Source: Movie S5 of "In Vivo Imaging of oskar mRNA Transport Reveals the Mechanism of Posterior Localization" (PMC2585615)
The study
The authors label oskar mRNA, or the RNA-binding protein Staufen (Stau), with fluorescent proteins and film living Drosophila oocytes at high magnification and fast frame rates, to test competing models of how the mRNA reaches the posterior of the oocyte.

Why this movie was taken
Stau can bind other RNAs, so the two labels were filmed together in one oocyte (apparently stage 9, no mutant or drug mentioned). oskMS2/MS2-GFP is oskar mRNA carrying MS2-binding sites, bound by MS2-GFP (left panel, grey; green in the merge). RFP-Stau is tagged Staufen protein (middle panel, grey; red in the merge). The right panel, unlabelled, appears to be the merge. Wide-field deconvolution microscopy; red and green were taken alternately, not simultaneously. 22 time points per channel, 1.052 s apart; no clock is printed, and the file may repeat frames. Posterior is to the right. Scale bar 5 µm.

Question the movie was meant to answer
How do the oskar mRNA and Staufen signals compare in position and behaviour over time?

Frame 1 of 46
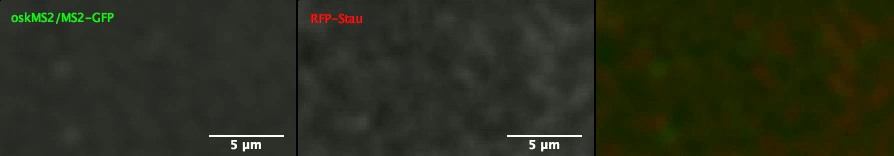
The Drosophila oocyte is sorting oskar mRNA toward its posterior pole, where other work shows that Oskar protein will assemble the pole plasm and so specify the abdomen and germ cells. The mRNA, made in the nurse cells, travels as ribonucleoprotein particles containing many proteins. Among them is Staufen, a double-stranded-RNA-binding protein needed for oskar localisation and translation. Kinesin-1 is the motor implicated in carrying these particles along a microtubule network only weakly biased toward the posterior (about 60% of microtubules grow that way, PMC5643094), and cytoplasmic flow can also move them.

MS2-GFP reports the tagged oskar RNA and RFP-Stau reports Staufen, so the test is whether both labels occupy the same particles and move together. Staufen binds other RNAs too, and some of it may be free, so its signal need not match oskar everywhere.

At this moment most of both signals is diffuse or unresolved. The oskar label shows two faint but distinct concentrations in the anterior part of the field, probably particles. Staufen forms a patchy haze that is stronger toward the posterior, plus a small patch about 1 µm from the lower oskar concentration. That patch could be a neighbour, or the same particle caught a moment later, because the channels were taken alternately and a fast particle would appear offset between them. A single frame cannot tell these apart.

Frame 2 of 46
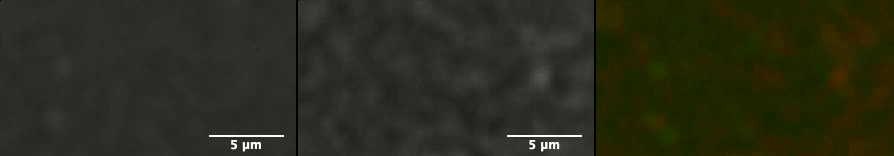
The two oskar concentrations behave differently at once: the upper one is parked while the lower one runs, and it runs away from the posterior. The lower signal shifts about 1.5 µm, roughly equally anteriorly and sideways, which is about 1.4 µm/s if the step is 1.05 s and is too far for simple diffusion of such a particle. A wrong-way run is no surprise: other work finds that only about two-thirds of oskar tracks head posteriorly, on a network in which some 40% of microtubules grow anteriorly (PMC5643094). Kinesin-1 on such a microtubule, dynein, or local flow could each do this.

The upper concentration moves no more than about 0.3 µm, close to what noise could give. Since only about 12% of oskar particles are mobile at any moment (PMC5643094), a pause is the usual state, and its stillness beside a running neighbour argues against a current sweeping both.

The earlier Staufen patch lies close to the middle of the lower particle's step, within about 0.4 µm, where alternating exposures would put a shared particle. No clear Staufen spot marks it now, so association is only suggested. Staufen instead forms a distinct spot within the posterior haze with no clear oskar counterpart: a particle coming into focus, Staufen on another RNA, or an oskar particle with too little MS2-GFP to detect.

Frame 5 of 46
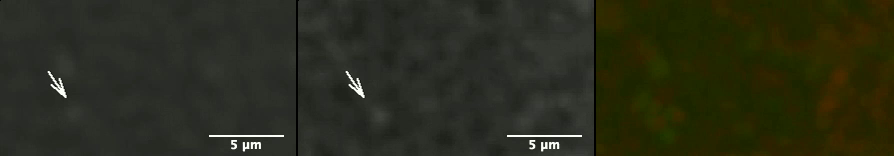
The lower oskar particle reverses: it finishes its anterior run and then heads back toward the posterior, now with a Staufen signal beside it. It covers about 1.3 µm more, anteriorly and sideways, turns, and then advances posteriorly by about 0.8 and 1.0 µm in two steps. At 0.8–1.3 µm/s this is directed movement. Changing between oppositely oriented microtubules, or switching between kinesin-1 and dynein, would reverse a cargo like this, though neither motor nor track is labelled and local flow remains possible.

Staufen is indistinct near the particle at the turn, then a weak spot appears within about 0.4 µm of it and strengthens on the return path, leading oskar by about 0.5 µm beside the authors' arrow. A moving particle imaged alternately could show this lead, so this is the first good candidate for shared cargo.

The upper oskar concentration barely moves throughout, which argues against whole-field drift and suggests that neighbouring particles differ in motor engagement or tethering.

The posterior Staufen spot also travels, mostly sideways, covering about 2 µm in two steps before it is lost, with no oskar above background at any position. It may be Staufen carried on another RNA, or on oskar too weakly labelled to see.

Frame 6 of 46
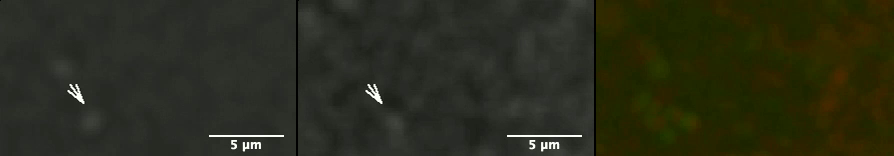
The oskar particle continues toward the posterior and slightly sideways, and the Staufen signal advances with it. This repeated co-movement is stronger evidence than the earlier near-overlap that the RNA and Staufen travel as one ribonucleoprotein particle. Both spots shift by roughly 1.2–1.35 µm. If this is one 1.05 s step, the speed is about 1.2 µm/s, well above the 0.36–0.47 µm/s averages reported for oskar particles (PMC5643094), so this is a fast run.

Staufen still leads by about 0.4 µm. At this speed, alternating exposures could produce such a gap, so it need not mean that the molecules occupy separate structures.

The upper oskar concentration hardly moves while its neighbour runs, so bulk flow sweeping both along is unlikely, though local flow remains possible. A motor pulling the particle along a microtubule, probably kinesin-1, fits this directed run better, but neither motor nor track is labelled. The posterior Staufen haze persists without a clear oskar match.

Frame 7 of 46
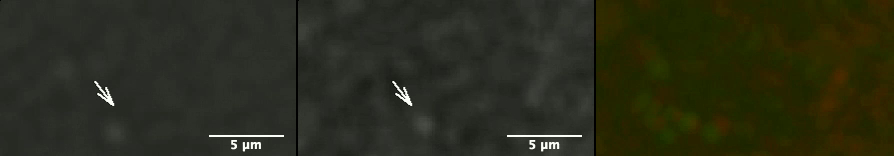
The oskar-Staufen particle keeps running toward the posterior and seems to cover more ground than in the previous step. The oskar signal advances by about 1.8 µm and the Staufen signal by about 1.9 µm. Over one 1.05 s interval that is roughly 1.7–1.8 µm/s, high for oskar particles, so a motor run may be boosted by local flow or microtubule sliding, although faint, blurred spots make the estimate rough.

Staufen's lead grows to nearly 1 µm as the step lengthens. A gap that scales with speed is what alternating exposures of one shared particle would give, which strengthens the case for co-transport. Staufen now also lies to one side, so either the path bends between exposures or localisation is imprecise; two separate particles remain possible.

The upper oskar concentration fades but barely moves, again arguing against a field-wide current. The posterior Staufen haze still lacks a clear oskar counterpart.

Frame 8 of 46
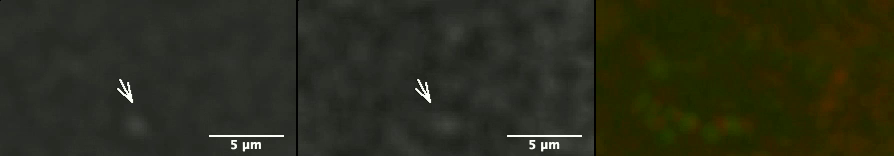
The oskar-Staufen particle continues its run toward the posterior without pausing, which fits a motor still engaged on its track. The oskar signal and Staufen each advance about 1.5 µm, roughly 1.4 µm/s if this is one 1.05 s step. That is still fast, so local flow or microtubule sliding may add to a motor such as kinesin-1.

The order of positions now supports one shared particle: the previous Staufen spot lies almost midway between the last two oskar positions, and Staufen again leads by about 0.8 µm, half a step. A single particle imaged alternately in the two channels would do this. Staufen's earlier sideways offset disappears as oskar reaches the same line, so a bend in the path probably explains it.

The merge appears to retain past positions, so its beaded row probably traces this journey rather than several particles at once. The upper oskar concentration, still until now, dims and shifts about 0.8 µm toward the posterior. It may be setting off on a run of its own, though at this brightness one step is weak evidence, and a shared current could move both particles this way.

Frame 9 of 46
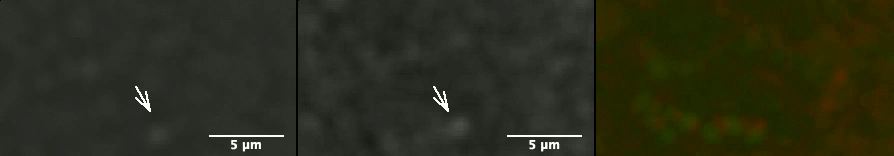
The oskar-Staufen particle is still running toward the posterior, but the two labels no longer advance by equal amounts. The oskar signal moves about 1.5 µm, drifting further sideways, while Staufen moves only about 0.9 µm and becomes more distinct. Staufen's forward lead therefore shrinks to about 0.2 µm, leaving the labels roughly 0.6–0.8 µm apart, mostly sideways.

If this is one particle, it probably slowed or turned between the alternating exposures. A motor such as kinesin-1 meeting an obstacle or changing microtubule could do this, as could local flow easing, but no track or motor is visible. The previous Staufen position still falls about midway along the latest oskar step, though slightly to one side, so co-transport remains the better reading.

The sideways gap is a caution: alternating exposures explain it only if the path bends. Imprecise positions for faint spots, or two neighbouring particles, could also account for it.

The upper oskar concentration moves posteriorly again, by about 0.9 µm, so it is now running too, more slowly than its neighbour. Both head the same way here, so this step alone does not separate two motor-driven runs from a shared local current.

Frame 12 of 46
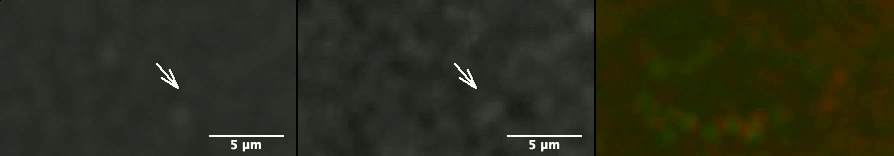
The oskar-Staufen particle's run has broken off and then restarted, the stop-and-go expected if a cargo loses its motor or track and then re-engages. The oskar signal stays put for one step and shifts about 0.5 µm sideways in the next, then moves about 1.7 µm, posteriorly and sideways. Staufen falls back anteriorly by about 0.8 µm, recovers, then makes a similar but dimmer advance. Motor switching, an obstacle or local flow could cause this.

Sharing the pause and restart supports one particle. However, the labels stay about 0.6 µm apart while oskar barely moves, so alternating exposures explain the gap only if the particle jiggles between them; poor localisation is also possible.

The upper oskar concentration keeps travelling posteriorly and sideways by about 0.9–1 µm per step while its neighbour pauses, then slows to about 0.3 µm as the neighbour restarts. The two particles are therefore not being carried by one shared current, and each is probably driven by its own motors. Staufen along the upper particle's path barely exceeds the haze, so whether it carries Staufen is unclear.

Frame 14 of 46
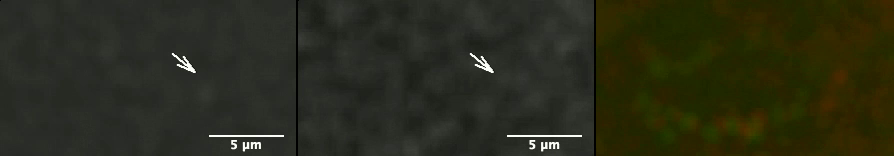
The oskar particle is still moving but changes course: after about 1.4 µm mainly toward the posterior, it covers about 1.1 µm mostly sideways, curving away from its earlier line. A motor such as kinesin-1 following a bent microtubule, or switching to a crossing one, could produce this turn. That would fit the weakly biased network inferred from other work, although local flow could also bend the path.

The Staufen position from before this interval falls close to midway along the first oskar step, and a very faint later Staufen signal lies near the middle of the second. Alternating exposures of one turning particle would place them there, so the sideways offset supports co-transport here. By the end both labels are dim and Staufen is hardly distinguishable from the haze, perhaps because of defocus or bleaching; this does not show that Staufen has left the RNA.

The upper oskar concentration fades nearly in place while its neighbour moves, again suggesting that the particles are driven separately.

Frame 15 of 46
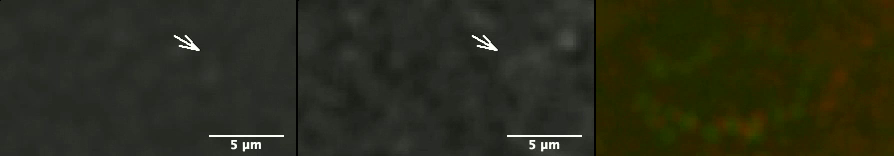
The oskar particle continues the turn it had begun, travelling almost entirely sideways with little posterior gain. Its very faint signal shifts about 1.4 µm, in step with the authors' arrow. If this is one 1.05 s interval, the speed is about 1.3 µm/s, too far and too directed for simple diffusion. A motor, probably kinesin-1, following a microtubule across the oocyte's axis would do this. In a weakly biased network such detours are expected, since posterior delivery depends on the average of many runs. Local flow remains possible.

Staufen is only a broad, weak patch about half a micrometre ahead along the new course. Alternating exposures of one particle could give that lead, but the patch barely exceeds the haze, so this step adds little evidence for co-transport.

Farther posterior, a compact Staufen spot becomes distinct without a visible oskar partner. It may be Staufen on another RNA, or an oskar particle with too little MS2-GFP to detect.

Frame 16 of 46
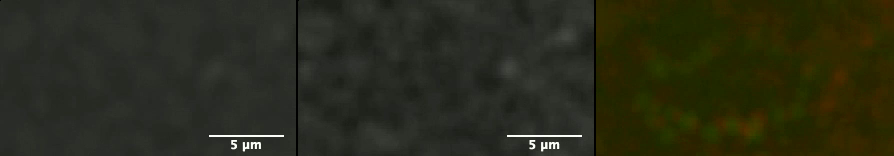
The oskar-Staufen particle appears to slow or pause after its turn, as expected if its motor lets go or meets an obstacle. The Staufen patch sharpens into a compact, brighter spot but shifts only about 0.3 µm, far less than the previous steps. A very faint oskar signal now lies within roughly 0.3–0.4 µm of it, close to the limit of what can be located here. Alternating exposures should separate the labels least when a shared particle stands still, so the smaller gap favours co-transport, though another Staufen particle coming into focus could look the same.

Staufen's recovery makes bleaching an unlikely reason for its earlier fading; the particle more probably moved vertically through focus. It also gives no sign that Staufen had left the RNA.

The more posterior Staufen spot dims and shifts by about 0.4 µm. A faint oskar signal, hardly above background, now lies about 0.7 µm farther posterior, so an oskar partner is possible but not established, and its RNA cargo, if any, remains unknown.

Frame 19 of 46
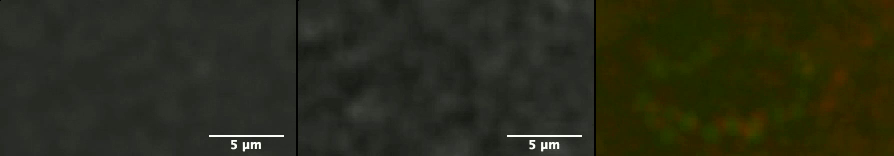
The oskar-Staufen particle resumes moving sideways, drifting slightly away from the posterior, then stops with its two labels almost superimposed. That is the clearest sign yet that they share a particle. From its pause, Staufen jumps about 0.8 µm and leads a now-distinct oskar spot by nearly 1 µm. One step later oskar has moved about 0.8 µm to close to that Staufen position, while Staufen shifts only about 0.3 µm, leaving them within about 0.2 µm. One particle imaged alternately would separate while moving and coincide when still.

A motor following a crossing microtubule could drive this detour, although a move this short could also be local flow. Both labels then dim, with a faint oskar signal falling back about 0.7 µm and Staufen lost in the haze. The particle has probably left focus, so a reversal is uncertain.

A broad Staufen patch brightens in the anterior cytoplasm without visible oskar, perhaps Staufen on other RNA or unresolved protein.

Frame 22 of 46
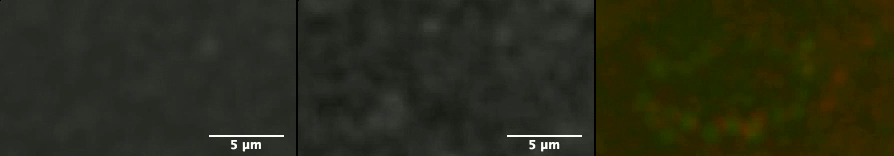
The oskar particle has restarted after its apparent setback, moving mostly sideways, first slightly anterior and then posterior, before stopping again. It brightens as it covers about 0.8 and then 1.0 µm, then holds within about 0.1 µm. That is motor-like stop-and-go along a crossing or bent track, though local flow could do the same. The renewed brightness suggests that its earlier fading was a temporary excursion from focus, not loss of the RNA.

Staufen gives weaker support here. A faint streak lies between two successive oskar positions, where alternating exposures of one particle should put it, but when oskar stops the nearest compact Staufen spot is about 0.8 µm away. That may mean little Staufen signal above the haze, or a move between the two exposures, and it does not show dissociation.

A second oskar spot appears on the anterior side, at first about as bright as the main particle. It shifts about 0.6 µm anteriorly, then dims almost to background, so its later path is uncertain. Compact Staufen spots also appear away from visible oskar, possibly on other RNA; the anterior Staufen patch only flickers and spreads.

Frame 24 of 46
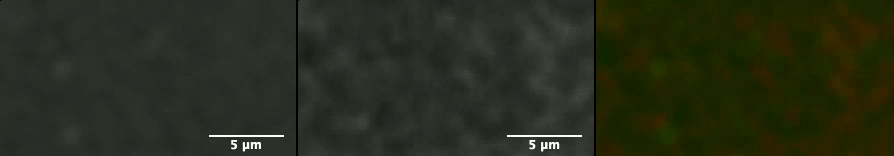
The oskar-Staufen particle ends the recorded sequence nearly stationary, with its labels drawing together again. The oskar signal shifts only about 0.4 µm, while a Staufen spot beside it sharpens almost in place. Their separation falls from about 0.8 to 0.5 µm, so Staufen's weak showing at the last stop was probably focus or haze rather than dissociation. The second oskar spot brightens again about 0.8 µm from its last faint position, so it too had probably only left focus. The compact Staufen spot without oskar disappears, too briefly to identify.

The next abrupt change is the recording starting over, not biology: both labels jump, the merge loses its accumulated trail, and two anterior oskar concentrations reappear as at the start.

If one particle was followed throughout, its steps add up to about 22 µm in about 23 s, yet it gained only roughly 9 µm posteriorly and 6 µm sideways. Net posterior progress near 0.4 µm/s, well below its fastest steps, reflects an initial anterior run, pauses and sideways detours. That fits motor runs on a weakly biased microtubule network, though flow could contribute.

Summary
The Drosophila oocyte moves oskar mRNA posteriorly in ribonucleoprotein particles containing Staufen. Other work implicates kinesin-1 and a weakly posterior-biased microtubule network; neither is labelled here. One faint oskar spot first ran anteriorly and sideways for about 2.7 µm (frames 1–3), then reversed. From about 2 to 8 s (frames 3–9) it ran mainly posteriorly with a nearby Staufen signal, at 0.8–1.8 µm/s. It paused at about 9–10 s, restarted by 11–12 s (frame 12), then turned sideways at 13–15 s (frames 14–15). It slowed near 16 s (frame 16), made shorter sideways moves with stops, and was almost still at the end. If one particle was followed throughout, its steps total about 22 µm for a gain of roughly 9 µm posteriorly and 6 µm sideways in about 23 s. Its steps are faster than the 0.36–0.47 µm/s averages reported for oskar particles (PMC5643094). The runs, reversal, pauses and turns fit motor transport, though local flow may contribute. A second oskar particle moved at different times. At frame 24 the recording restarts, so later frames are not independent evidence.

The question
For this one particle, the movie answers fairly well. An oskar particle and a Staufen signal ran, paused, restarted and turned together, as expected of shared cargo. Averaged over the whole track, Staufen is strongest about midway between successive oskar positions, where it is several times higher than at displaced positions; one particle imaged alternately would do this. Staufen usually led by about 0.4–0.9 µm during runs (frames 6–8), and the labels drew close at some stops (frames 16 and 18). Staufen was indistinct in some frames, however (2–3, 13–15, 21), and sideways gaps (frame 9) or separation during pauses fit less neatly. The upper oskar particle showed little Staufen above the haze, and Staufen spots appeared without visible oskar, so the detected signals do not match everywhere. Weak labels could hide partners. Another live-imaging study found oskar and Staufen in separate particles until near the posterior pole (PMC2705681), so how often they travel together cannot be settled by one selected particle.

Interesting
First, the particle reversed (frames 3–4) and later turned sharply to travel sideways (frames 14–15). It may have switched between differently oriented microtubules, followed a bent one, or, at the reversal, changed motor. I am fairly sure of both turns, but not their cause. The early anterior run is tied to Staufen only weakly. Imaging labelled microtubules with oskar, with and without kinesin-1, would test this.

Second, neighbouring oskar particles moved at different times. The upper one stayed still while its neighbour ran anteriorly, reversed and ran back (frames 1–7). It then moved posteriorly at about 0.9 µm per step, starting while the neighbour was still running and continuing through the neighbour's pause, and stopped as the neighbour restarted (frames 8–12). This suggests separate motor engagement rather than a shared current. Confidence is moderate because the upper spot is faint. Tracking many particles alongside passive tracers would separate flow from motor transport.

Third, compact Staufen spots appeared toward the posterior without clear oskar. One travelled about 2 µm (frames 2–4); another (frames 15–16) had at most a doubtful oskar signal nearby. They might carry another RNA, little labelled oskar or no RNA. The spots seem real, but their cargo is unknown. Simultaneous two-colour imaging, plus single-molecule RNA detection of oskar and other candidate RNAs, would help.

